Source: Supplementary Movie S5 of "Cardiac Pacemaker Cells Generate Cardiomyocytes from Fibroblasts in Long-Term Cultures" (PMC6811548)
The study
The authors isolate sinoatrial node cells (the heart's pacemaker cells) from adult guinea pigs, culture them at relatively low density for up to several weeks, and examine the cells found around them, which include fibroblast-like cells, by microscopy, gene and protein expression, electrical recording and drug treatment.

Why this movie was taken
It is part of the functional description of cell clusters in these cultures, at about 3 weeks. Cells were loaded with the calcium indicator Fluo-4 AM (green, brighter when free calcium inside the cell rises) and filmed on an inverted fluorescence microscope (excitation 450-490 nm, emission above 520 nm) onto video. Single panel, with no labels, clock or scale bar; frame interval and scale are not stated. The text cites Movies S4 and S5 together and does not say how they differ. No drug treatment is mentioned for this movie. Individual cell types are not marked in the frames.

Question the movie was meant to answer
Does calcium inside the cells change over time, and if so, where in the field and with what timing between areas?

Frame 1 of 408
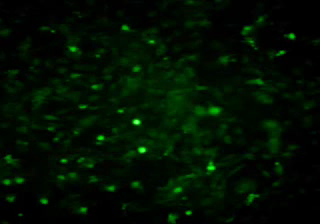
This is a roughly three-week-old culture grown from adult guinea pig sinoatrial node, in which pacemaker cells may share a cluster with fibroblast-like cells and other descendants; nothing here marks which is which. In freshly isolated pacemaker cells, other work shows that the funny current, L- and T-type calcium channels and calcium release through ryanodine receptors, returned as inward current by sodium-calcium exchange, together drive each spontaneous beat. Every action potential then raises cytosolic calcium, and SERCA and the exchanger clear it. Where gap junctions link cells, the rise spreads almost together across them; uncoupled cells would fire on their own schedules, and fibroblast-like cells might show slow, IP3-driven waves or stay quiet.

Fluo-4 now reports mostly low calcium: a dim, continuous haze of elongated, roughly aligned cells fills the middle of the cluster, which suggests a multilayered sheet partly out of focus. Scattered through it are compact, rounded bright cells. These may hold high calcium, but Fluo-4 is not ratiometric, so thick, heavily loaded or dying cells would look the same. One frame cannot separate rest from mid-transient; the test is whether the dim sheet brightens and relaxes repeatedly, and whether its regions do so together.

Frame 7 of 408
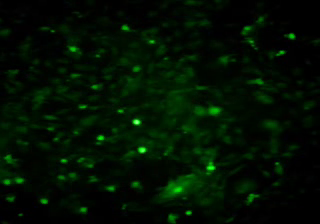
A discrete group of cells near the lower edge of the cluster has just raised its calcium while most of its neighbours have not. Fluo-4 is low there through frame 5, then jumps within one frame across a broad, spindle-shaped patch surrounding one already bright cell, peaks by frame 7 and has filled the whole patch. An onset this abrupt and area-wide fits an action potential opening L-type channels and triggering ryanodine-receptor release better than a slow IP3-driven wave, although the unknown frame interval leaves that open. The patch may be one large spread cell or several cells joined by gap junctions.

The central sheet instead dims slightly, so the first frame probably caught it late in a decaying transient. A patch toward the right edge falls much further, from near its peak at frame 1 to about a quarter of its rise by frame 7, so it had only just fired. Cells at the far left margin rise abruptly at frame 5, one frame before the spindle. These areas are therefore out of phase, while most compact bright cells hold steady, as non-cycling cells would.

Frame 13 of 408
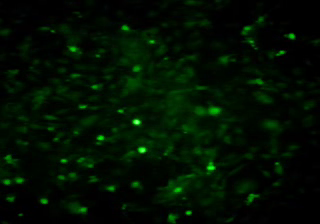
Separate groups of cells are firing in turn rather than as one sheet. As the spindle-shaped patch near the lower edge falls gradually back toward its dim fibrous texture, two adjoining patches high in the cluster begin to rise at frame 8, peak together around frame 9 and fade more slowly, the lower of the two still slightly raised at frame 13. By frames 12-13 a third, smaller patch lights up beside a steady bright cell toward the lower left.

This fast rise and slower fall is what voltage-triggered calcium entry and release followed by SERCA and sodium-calcium exchanger clearance would produce, strengthening the earlier reading without excluding fast store release. The paired patches probably share gap junctions, or are parts of one cell. No front crosses the tissue between the three sites, which favours several weakly coupled or independent oscillators, although conduction through poorly loaded cells could be missed. Whether each site repeats, and at what interval, is still unknown.

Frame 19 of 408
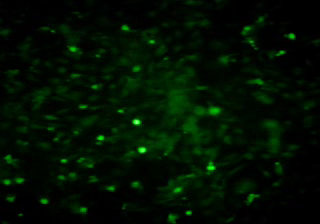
The central sheet has now fired, its cells raising calcium almost as a unit. Fluo-4 begins to rise at frame 15, most clearly in the upper central patch. By frame 16 it is high there and in separate patches below it, and it stays high to frame 18 before starting to ease. Near-simultaneous onset across patches with dimmer tissue between them suggests a shared action potential spreading through gap junctions, perhaps via poorly loaded cells; slow IP3 diffusion would more likely show a creeping front.

At frame 19 an elongated patch near the right edge switches on, about three frames behind. Delayed conduction or an independent pacemaker could explain that lag. The central sheet and right-hand area were both dimming when the movie began, so this is probably their next cycle and the first hint of repetition. Meanwhile the high paired patches and the lower-left patch relax, and the spindle-shaped patch has not refired, so its cells did not follow the central beat.

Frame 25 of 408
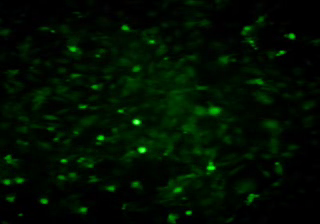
The central sheet is now clearing the calcium from its beat, and no further large area fires. Its Fluo-4 signal falls gradually from frame 19 to frame 25 after rising within about two frames, and the patches below fade alongside it. That asymmetry is expected when brief channel opening and store release are followed by slower removal through SERCA and sodium-calcium exchange, though dye buffering and slow unbinding could lengthen the tail.

The right-hand patch also relaxes, but only in its lower limb. Its bright upper end has not changed measurably with the beat, so it probably belongs to a separate, non-cycling cell. The lower limb's later start keeps it behind the centre, but one cycle cannot tell delayed conduction from an independent pacemaker. The high paired patches and lower-left patch finish returning to baseline.

The compact bright cells stay nearly constant while the sheet dims around them, so bleaching or lamp drift is unlikely to explain the decay. The spindle-shaped patch remains quiet, so its cycle is longer than the interval seen so far.

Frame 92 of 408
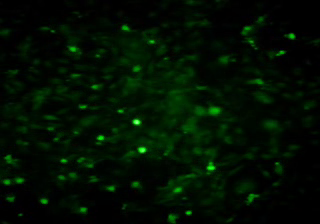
The cluster's areas are repeating oscillators, each keeping its own interval. The central sheet fires around frames 38, 61 and 84, about 23 frames apart, confirming that its earlier rise was part of a cycle. The high paired patches repeat faster, near 27, 47, 66 and 85, about every 19 frames. They trail the centre by about eight frames at 47 and four at 66, and rise almost with it at 84-85. No interval of either changes as they converge, so unequal rhythms drifting into phase explain the meeting better than entrainment through gap junctions.

The right-hand patch's lower limb fires near 38, 58 and 78, every 20 frames. It followed the centre by three frames, then coincides with it, then leads by four and six. A fixed conduction delay from the centre is therefore unlikely; a local pacemaker fits better. The spindle-shaped patch fires near 29, 53 and 77, every 24 frames. The far left margin and lower-left patch both repeat about every 23 frames, the margin leading by about six each time.

By frame 92 most areas are clearing calcium. The steady bright cells and unchanged baselines suggest sustained cycling without calcium overload.

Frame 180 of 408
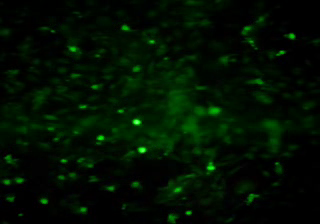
The cluster is still beating as several local oscillators, whose changing order follows from unequal but steady intervals. The central sheet fires near 107, 130, 153 and 176, still every 23 frames, and the high paired patches near 104, 123, 142 and 162, still every 19. The pair therefore slips from near-coincidence with the centre to seven frames ahead, then fires nine behind while the centre relaxes. Neither rhythm bends as they separate, so no entrainment is apparent.

The spindle-shaped patch fires near 100, 124, 145 and 171. The 145 beat is two to three frames early and the next interval is longer, so the following beat falls almost where its 24-frame rhythm predicts. It now precedes the centre by about five frames. The lower-left patch rises near 170, slightly ahead of the spindle it used to trail. The right-hand patch's lower limb trails the centre by seven, five and then two frames, a shrinking lag that its own 20-frame clock predicts and conduction from the centre would not.

Cells at the top margin, silent until now, raise calcium abruptly at frame 168 and clear it about half as fast as the others, perhaps a cell that rarely reaches threshold. Elsewhere each regular area relaxes to a low baseline between beats.

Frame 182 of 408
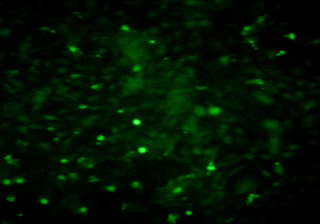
The high paired patches have fired while the central sheet is still clearing calcium from its last beat. Fluo-4 there is near baseline at frame 180, begins to rise at 181 and is clearly high by 182. Both patches brighten almost together, which again suggests that they share gap junctions or belong to one cell. The compact cell between them brightens only about as much as the tissue around it, so it probably lies over or under the beating patches and need not be taking part.

This rise comes about 20 frames after their last one near 162, close to their usual 19 and shorter than the centre's 23. It follows the centre by about five frames, where the previous beat followed by nine, so the delay is shrinking as two unequal clocks would make it; a fixed conduction delay would not. No front crosses the tissue between them.

A field-wide dimming of nearly a third at 181, with a rebound at 182, also affects the steady cells and is a video effect; only the relative rise of the pair is informative. The central and right-hand patches continue to fade relative to their peaks, presumably as SERCA and sodium-calcium exchange remove calcium.

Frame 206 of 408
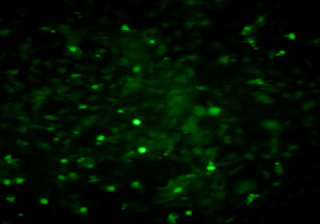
The cluster has completed another round of firing, and its pacemaking areas have shifted phase again. After frame 182 the high paired patches clear their calcium while the left side fires: the far left margin near 186 and the lower-left patch near 191, five frames later. The spindle-shaped patch fires near 196, about 24-25 frames after its last beat, so it is a fairly regular local oscillator.

The right-hand patch's lower limb, the central sheet and the high paired patches then fire almost together, near 198, 200 and 200. Their intervals since their last beats are about 20, 24 and 19 frames, each close to its usual value. Three different rhythms have therefore met without any of them being pulled to a common rate, and the pair's lag behind the centre has closed from five frames to almost none. A shared trigger would probably have shortened or lengthened at least one interval.

The spindle's lead over the centre has narrowed from about five frames to four, as its slightly longer cycle predicts. By frame 206 these areas are clearing calcium again, presumably through SERCA and sodium-calcium exchange, while a narrow strand high on the left shows a slower, more symmetrical rise that peaks near 204, kinetics closer to a slow store-driven signal than to a beat.

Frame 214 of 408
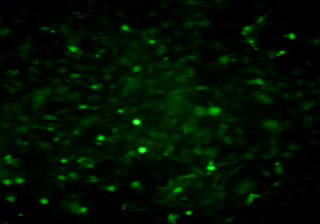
Calcium is being cleared in the middle of the cluster while cells on its left side start their own beats. Fluo-4 fades gradually across the central sheet, the high paired patches and the lower limb of the right-hand patch, as continued removal by SERCA and sodium-calcium exchange would produce. The spindle-shaped patch does not refire.

Cells at the far left margin raise calcium at frame 209 within about one frame, together with a small group of cells between the margin and the centre. The lower-left patch begins to rise at 213 and is fully high at 214, beside its steady bright neighbour. The margin has led this patch in every cycle so far, by about five to seven frames. Of all the areas, these two have kept the steadiest relation, which slow or intermittent coupling could explain. No front joins the two sites, however, and two clocks that both run near 23 frames would also stay in step for many beats.

The lower-left patch trailed the spindle at first and then slightly led it near frame 171. It has since fired earlier and earlier in the spindle's cycle, so a fixed drive between those two is unlikely.

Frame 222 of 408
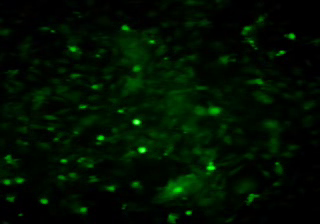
Three areas of the cluster fire in turn while the central sheet stays near baseline, so none of these beats is triggered by a visible beat in the centre. The right-hand patch starts first: its lower limb raises calcium by frame 218, while its upper end does not change. The high paired patches follow, faint at 219 and fully high by 220, and the spindle-shaped patch switches on between 220 and 221.

The right-hand patch trailed the centre near frame 178 and fired slightly before it near 198; it now comes before the centre has begun, which a local pacemaker with a shorter cycle explains and conduction from the centre does not. Every area returns at its own interval: the right-hand limb after about 19-20 frames, the paired patches after 19 and the spindle after 24-25. Their near-coincidence is therefore most simply several different rhythms meeting, without strong gap-junction coupling.

The lower-left patch meanwhile relaxes by 222, presumably as SERCA and sodium-calcium exchange clear its calcium.

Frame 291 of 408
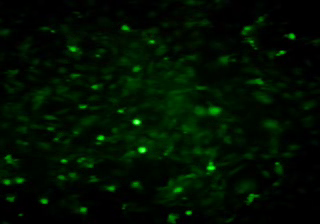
The cluster's local pacemakers pass through new combinations while every clock keeps its own interval. The central sheet fires near 223, 245 and 268, every 23 frames. The spindle-shaped patch, which fired two frames before it near 221, fires about one frame before it at 245 and almost exactly with it at 268. This is a gradual closing of about one frame per beat, as cycles of 24 and 23 frames predict.

The high paired patches and the right-hand patch's lower limb also meet: they fire within a frame of each other near 238, 258 and 277, while the centre is at rest or recovering. The pair's cycle is slightly shorter, and it had been closing on the limb by less than a frame per beat, so this long coincidence needs no shared trigger. The limb leads the centre by five to eight frames at 218-245 and trails by more than eight at 277, so fixed conduction looks less likely still.

The far left margin's lead over the lower-left patch has shrunk from about five frames to almost none by 278, so even that steadier relation is slipping. By 291 the main areas are near baseline, as expected if SERCA and sodium-calcium exchange still restore low calcium between beats.

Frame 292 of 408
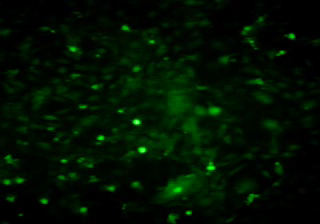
The central sheet and the spindle-shaped patch have fired together again, straight from the shared rest at frame 291. Within one frame Fluo-4 rises across the whole spindle, and the upper central patch brightens along with the smaller patches below it; both areas are already slightly raised at 291, so neither clearly leads. The abrupt, area-wide onset again fits action potentials opening calcium channels and triggering store release.

Both areas last fired about 23 frames ago, at 268. That is the centre's usual interval and within the spindle's normal spread of about 22-26 frames. Their relative timing has closed steadily, from the spindle leading by two frames near 221 to one at 245 and none now, so two slightly unequal clocks passing through phase explain the coincidence. Weak gap-junction coupling could hold them together briefly, but nothing yet shows either clock being reset. The tissue between them stays mostly dim, so no path is visible. The high paired patches and right-hand patch remain quiet, so the beat is not cluster-wide.

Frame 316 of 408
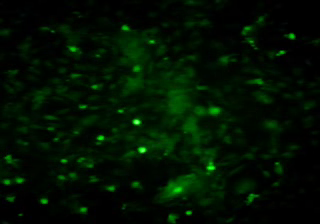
The central sheet and the spindle-shaped patch fire close together once more, but the order has now reversed. The centre is already high at frame 314 while the spindle is at rest; the spindle rises at 315 and peaks at 316. The spindle led by two frames near 221 and matched the centre at 268 and 292, so its one-frame lag now is what a 24-frame clock drifting past a 23-frame one predicts. It argues against gap junctions locking the two.

The high paired patches and the lower limb of the right-hand patch rise near 296 and 297, while the centre is recovering. The far left margin and the lower-left patch then fire together near 301. By 316 the paired patches have fired again, 19 frames after their last beat and exactly on their usual interval, so their rise alongside the centre is a coincidence of rhythms and need not be triggered by it. The right-hand limb is only beginning to rise, now more than a frame behind the pair.

The slow strand high on the left also brightens between about 310 and 316, rising over several frames where the beating areas take one or two.

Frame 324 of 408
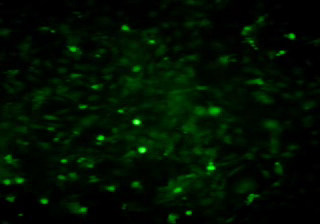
The beating areas are now recovering while three smaller areas fire after them. Fluo-4 falls gradually across the central sheet, the high paired patches and the spindle-shaped patch from about frame 318 to 324, presumably as SERCA and sodium-calcium exchange remove calcium.

The right-hand patch's lower limb brightens between frames 317 and 318, then starts to fade. It trails the centre by about three to four frames and the paired patches by about two. Near 277 it fired with the pair and near 297 it trailed by one frame, so it is slipping behind steadily, as its slightly longer cycle would produce. That argues against tight coupling between those two.

The lower-left patch and the far left margin fire almost together at 322-323, each about 21-22 frames after its last beat near 301. Early in the movie the margin led by about six frames, and near 209-213 by about five, so the lag that suggested slow coupling has disappeared. Separate oscillators with slightly different rates explain this better.

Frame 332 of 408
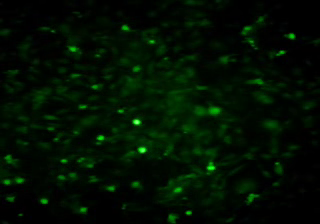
No area begins a new beat here; the whole cluster enters a shared rest, with the late-firing areas clearing calcium last. The lower-left patch fades beside its steady bright neighbour over about eight frames, having switched on abruptly, and the far left margin dims alongside it. The right-hand patch's lower limb and the central sheet also finish dimming. This slower fall again suits removal by SERCA and sodium-calcium exchange after a brief triggered rise, though Fluo-4 itself may prolong it.

The centre, the spindle-shaped patch and the high paired patches stay quiet, at least 16 frames after their last rise. That fits their own cycles of about 23, 24 and 19 frames, none of which is yet due. The shared rest therefore needs no common signal: several clocks happened to fire close together near 316, so their recoveries overlap. If they are independent, the pair should return first, then the centre, then the spindle.

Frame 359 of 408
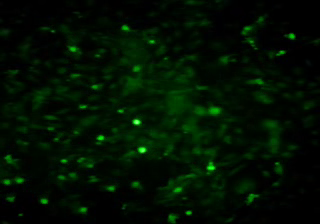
The areas return in the order their own rhythms predict, so the close firing of the central sheet and the spindle-shaped patch now looks like two clocks passing through phase. The high paired patches rise near 335, the centre near 337, the right-hand patch's lower limb near 338 and the spindle near 339. The spindle's lag behind the centre has grown from about one frame near 315 to two. When the centre fires again at 359, about 23 frames later, the spindle is still at rest, as expected if its slower cycle is falling behind.

The paired patches lead the centre by one to two frames at 335, then by about five at 354. The right-hand limb follows the centre by one frame at 338, then precedes it by about two at 357. Both changes follow from their shorter cycles of 19 and 20 frames.

The lower-left patch fires near 344 and the far left margin just after it, so their original order is now reversed. A small group between the margin and the centre fires near 351, and the slow strand high on the left brightens near 353. Baselines match those at 332, suggesting that clearance, presumably through SERCA and sodium-calcium exchange, keeps pace with each local beat.

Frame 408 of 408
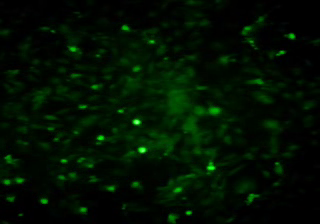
The cluster ends the movie as it began, with several local pacemakers firing in turn instead of one coordinated beat. The spindle-shaped patch fires near 363, four frames after the centre, and again at 387, now five frames behind the central sheet's beat at 382. The high paired patches fire near 374 and 393, and the right-hand patch's lower limb near 377 and 397. The centre begins its next beat at 405, as its 23-frame cycle predicts, and is still high at 408 without the spindle or paired patches.

Each area's last intervals match its first ones closely, so neither exhaustion nor a common rhythm has emerged. The lower-left patch and far left margin fire near 367 and 368, then 388 and 391, in the reverse of their first order. The right-hand limb precedes the centre's latest beat by seven frames, again arguing against fixed conduction from there.

The top-margin cells, which fired once near 168, fire a second time at 390 and again clear calcium slowly, and the slow strand high on the left brightens near 400. The repeated abrupt rise and recovery of the regular areas fits pacemaker-like calcium cycling, though Fluo-4 alone cannot identify the cells or the channels driving it.

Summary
The culture behaves as several local oscillators, each raising calcium within one or two frames and clearing half of it in about four. This fits action potentials opening calcium channels and triggering store release, followed by SERCA and sodium-calcium exchange, although Fluo-4 alone cannot identify these molecules or the cell types.

Six areas beat throughout, each at its own steady interval: the high paired patches every 19.2 frames (21 beats), the right-hand patch's lower limb 20.0 (20 beats), the lower-left patch 22.2 (18), the far left margin 22.7 (18), the central sheet 23.0 (18) and the spindle-shaped patch 23.9 (17). Their unequal rates make the order change continually. The spindle first fires ten frames before the centre, draws level at 268-292 and ends five frames behind it.

Other cells follow different programmes. A small group between the left margin and the centre fires every 30-43 frames, top-margin cells fire only near 168 and 390, and a strand high on the left shows slow, irregular rises near 16 and, after a long silence, from 204 onward.

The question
Yes: calcium changes repeatedly. The movie answers where and in what order clearly, but timing only in frames. Patches within the central sheet, within the spindle and within the high pair rise together to within about half a frame, and keep one rhythm, so each area is probably one cell or well-coupled cells. Different areas usually fire apart: the lower-left patch is high among resting main areas at 214, the centre and spindle are high together at 316, and the centre is high without the spindle at 408. No front travels between areas. Without a frame interval, beat rate and conduction speed cannot be given.

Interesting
1. No area visibly resets another. For most pairs, intervals do not depend measurably on when the other area fired, to about half a frame; the far left margin and centre meet over too narrow a range of phases to test. In models, unequal node cells share one beat across a wide range of coupling, failing when coupling is weak and cell differences large (PMC9750028). The areas are therefore probably almost uncoupled. I am fairly confident there is no locking, less so that junctions are absent. Pacing one area, a gap-junction blocker and connexin staining would test this.

2. Intervals within an area vary by only about 1.5-4%, compared with about 7% in single isolated guinea pig node cells (PMC5612473). Coupling of several cells inside each area might average out their noise, but different culture and temperature could also explain it. Voltage recording with block of the funny current or ryanodine receptors would show what sets each clock.

3. Most compact bright cells show no cycle and fade by only about 5%, and one small cell near the centre brightens by about a third between frames 150 and 240 and stays bright. Steady cells could be unexcitable fibroblast-like cells, damaged cells, heavily loaded cells or dormant pacemaker cells, which in other work do not fire yet are alive (PMC9780451). The slow strand is a better candidate for fibroblast-like, store-driven signalling, but that is a guess. A ratiometric dye, a viability stain, and HCN4 and vimentin staining of the same field would help.

